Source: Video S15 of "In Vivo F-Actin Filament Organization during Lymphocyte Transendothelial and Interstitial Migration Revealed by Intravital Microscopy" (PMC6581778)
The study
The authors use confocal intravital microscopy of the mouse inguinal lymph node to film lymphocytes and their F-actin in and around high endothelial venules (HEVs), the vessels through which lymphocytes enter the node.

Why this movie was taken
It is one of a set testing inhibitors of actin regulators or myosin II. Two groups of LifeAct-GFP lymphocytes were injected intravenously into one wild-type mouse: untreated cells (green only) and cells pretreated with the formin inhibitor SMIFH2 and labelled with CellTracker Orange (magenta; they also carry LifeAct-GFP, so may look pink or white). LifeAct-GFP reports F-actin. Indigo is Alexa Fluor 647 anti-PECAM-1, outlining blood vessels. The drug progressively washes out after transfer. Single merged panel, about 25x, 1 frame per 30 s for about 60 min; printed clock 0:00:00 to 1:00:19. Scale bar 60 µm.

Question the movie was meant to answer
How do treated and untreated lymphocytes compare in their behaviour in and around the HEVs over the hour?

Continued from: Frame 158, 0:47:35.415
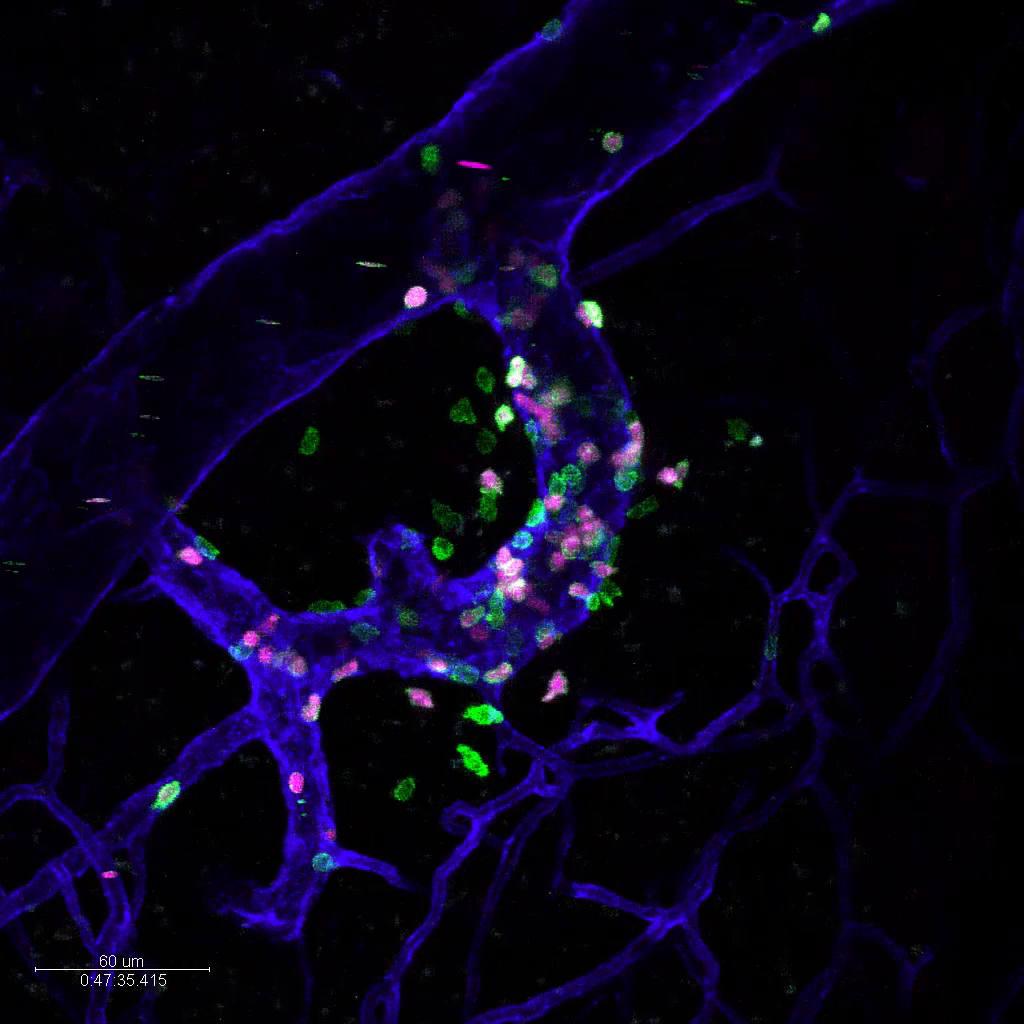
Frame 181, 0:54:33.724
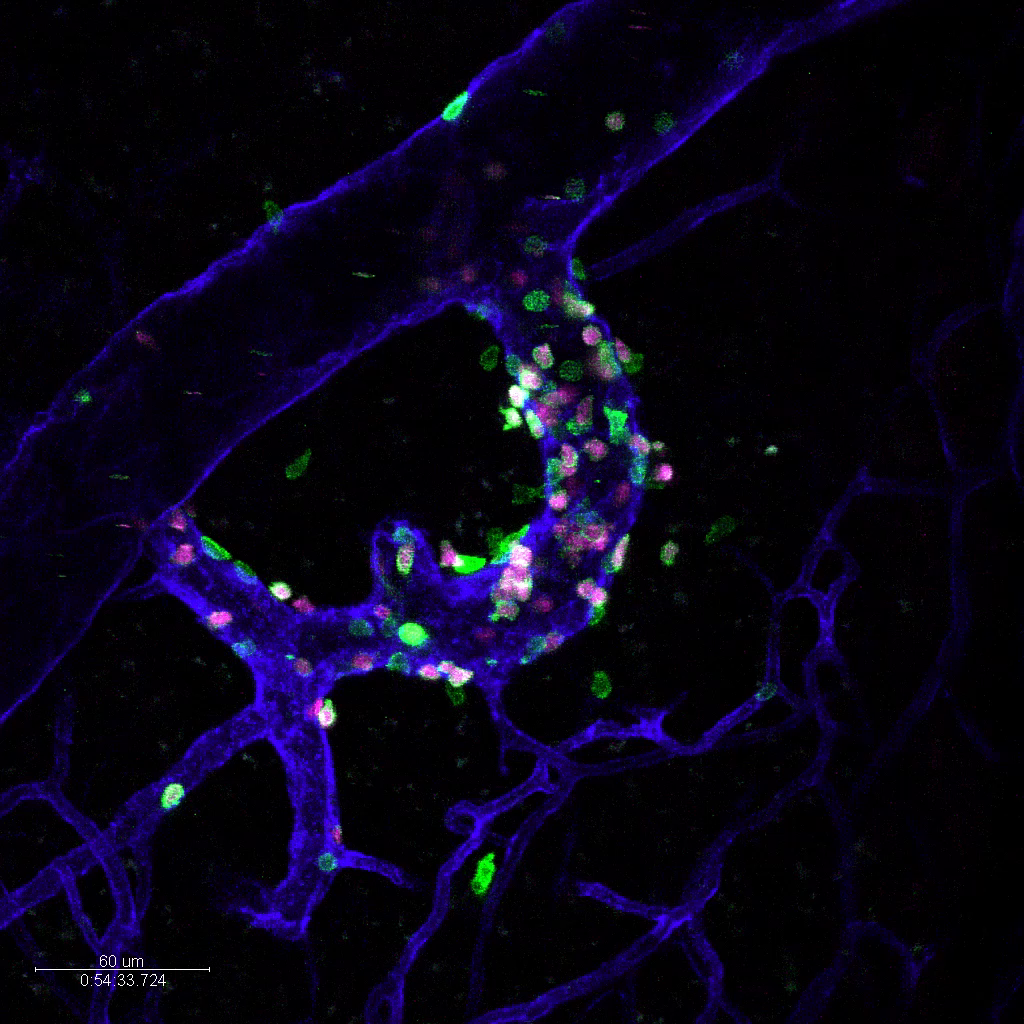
Leaving the endothelium does not commit these lymphocytes to leaving the vessel's surroundings. Two SMIFH2-treated cells below the venule, including the slow one under the bend, stretch and move back to the lower wall by about 51 min. A third, inside the bend, elongates and travels about 22 µm back to the inner wall in three minutes, reaching the cluster near 50.5 min. Depth hides whether any re-enters. Such speed and polarity argue against persistent paralysis. Untreated cells inside the bend fall from about seven to three or four, some probably flattening along the inner wall while others change depth.

Untreated migration still ranges farther. One LifeAct-bright cell pauses against a capillary, then passes it, covering roughly 40 µm in seven minutes. A treated cell emerging beside the left branch by 50 min barely advances afterward. At the suggested shared exit site, treated cells flatten along the wall and another untreated cell appears outside, modest support for a hotspot.

The inner-wall cluster loosens slightly as a treated cell and a LifeAct-bright untreated one extend toward the side loop. Supply continues: an untreated cell stays on the large vein's wall for over four minutes, creeping about 2 µm/min, as an arrested cell would.

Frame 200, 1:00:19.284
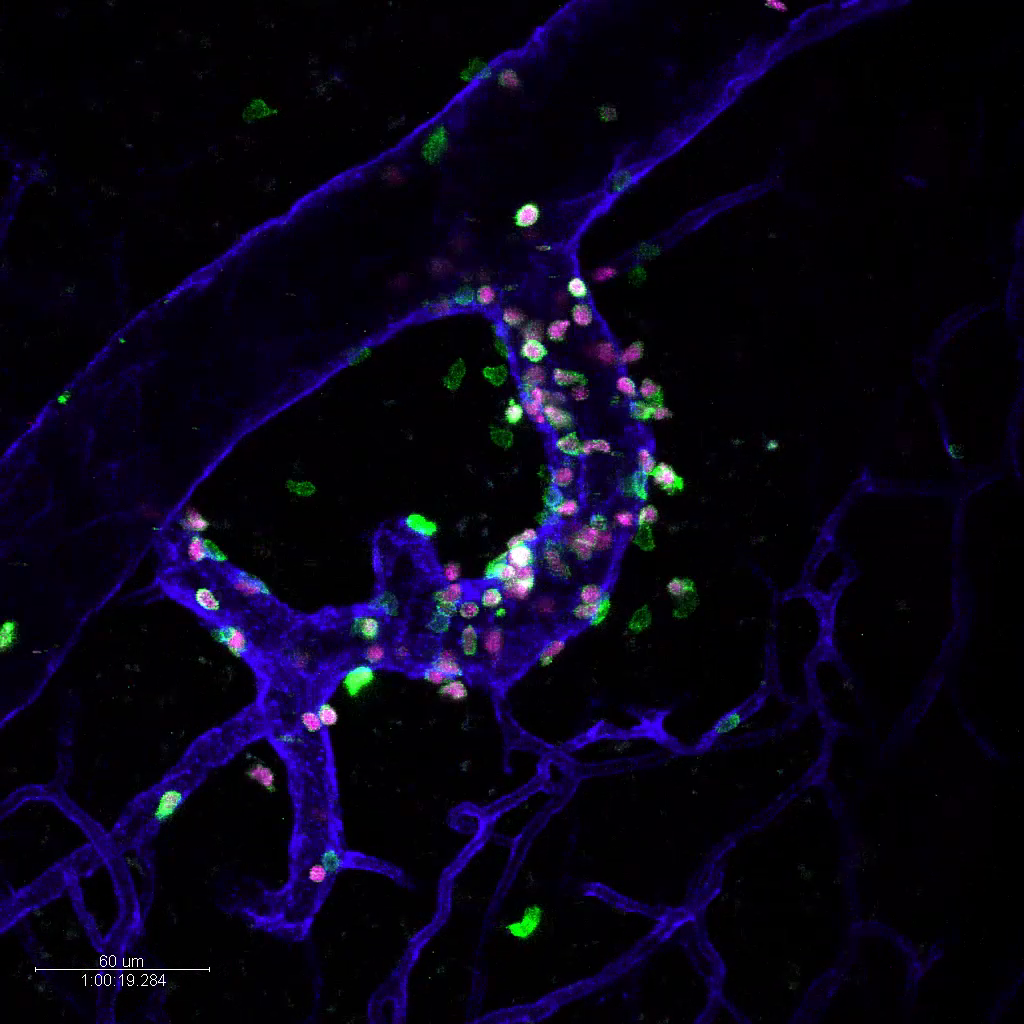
Both groups now complete exits. A LifeAct-bright untreated cell in the venule spreads against the lower wall by about 57.5 min, flattens along it near 59 min, and is outside left of the branch at the end. It probably searches for a permissive site, then squeezes through within about a minute. A second bright untreated cell spreads against the outer wall and appears to cross beside the long-stationary treated cell.

SMIFH2-treated cells do the same. One leaves the branch corner, crosses the branch and comes out on its far side, travelling about 23 µm in under three minutes, an untreated pace. Another emerges from the lower wall after 59 min, and more gather at the outer wall. The bright treated cell freed near 28 min puts out protrusions but has not left; the inner-wall cluster persists.

Over the hour, treated cells arrest and cross, yet fewer get away: about five treated and twelve untreated profiles now lie clearly outside, although treated cells predominate in the venule. Formin loss is plausible, but SMIFH2 also inhibits several myosins in other work (PMC8121067). The distant untreated cell keeps reshaping yet doubles back, netting only about 20 µm, so short displacement alone does not demonstrate inhibition.

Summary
High endothelial venules capture circulating lymphocytes, which arrest on the endothelium, crawl, squeeze through and migrate into the node. At the start, both groups were already concentrated in the PECAM-1-outlined bend, while the capillaries were nearly empty, consistent with selective capture. SMIFH2 therefore did not prevent arrest, but most cells clearly outside were untreated, and one moved about 10 µm/min by 5:45.

A treated cell appeared to cross the outer wall by 10:18 but barely advanced afterward. Another, apparently treated and LifeAct-bright, was held by its rear at the inner wall until about 28 min, then rounded up and stayed there. Further treated cells crossed from about 16 min, some within a minute. By 19–22 min and again by 26–29 min, single treated cells migrated at 7–9 µm/min, an untreated pace, while others stalled throughout. This mixture did not clearly shift with time, so recovery by washout is possible but not shown. Exits in both groups became more frequent by 47:35. At 1:00:19 the venule was still crowded with a similar number of cells, suggesting that supply roughly balanced exit.

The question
The movie answers this partly. Both groups arrest and cross, but untreated cells more often leave the wall and range farther. In the last quarter hour about five treated and twelve untreated profiles lay clearly outside, against roughly 35 and 16–20 in or over the venule, where faint untreated cells are probably undercounted. Treated cells tracked outside advanced about 1 µm/min net (median over two minutes; 2.4 without the long-parked ones), against about 3.3 for untreated. Inside, treated cells were only slightly slower. The frame at 0:00 shows the early imbalance; 10:18 and 33:38 show treated cells lingering beside the wall; 47:35 shows treated cells outside the lower wall alongside more dispersed untreated cells. This favours delayed exit and departure in a subset of treated cells over blocked exit.

It cannot establish that formins are responsible. Few cells could be followed, depth is unresolved, washout was not measured, and dye, damage or SMIFH2's effects on several myosins (PMC8121067) could contribute. The identity of the drug is also open: the paper's text names CK-666 before SMIFH2 when it cites Videos S15 and S16. If this is the CK-666 movie, the slowing would instead concern Arp2/3.

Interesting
1. Lymphocytes may share exit sites. Several cells of both groups emerged through the lower wall left of the small branch, and preferred crossing sites are known in popliteal nodes (PMC9715433). Confidence is low to moderate, because crowding could produce the same pattern. Mapping exits in 3D, comparing them with randomised positions and staining laminin would test it.

2. A mostly treated cluster persisted at the inner bend for the hour. It could be cells held in an endothelial pocket, as described in other HEVs, or adhesion between impaired cells. Persistence of the cluster is clear, but its cause and whether the same cells stay are not. Photoconverting the cluster, adding a viability dye and swapping dyes between groups would help.

3. Exit may be reversible. Cells of both groups left the wall and then turned back, treated ones as early as 20–22 min. In popliteal nodes lymphocytes crawl between endothelium and stromal sheath before leaving (PMC9715433), which could hold them nearby. The return to the wall is fairly convincing; re-entry is not. Faster, thinner z-stacks with a basement-membrane label, plus chemokine-receptor blockade, would test this.

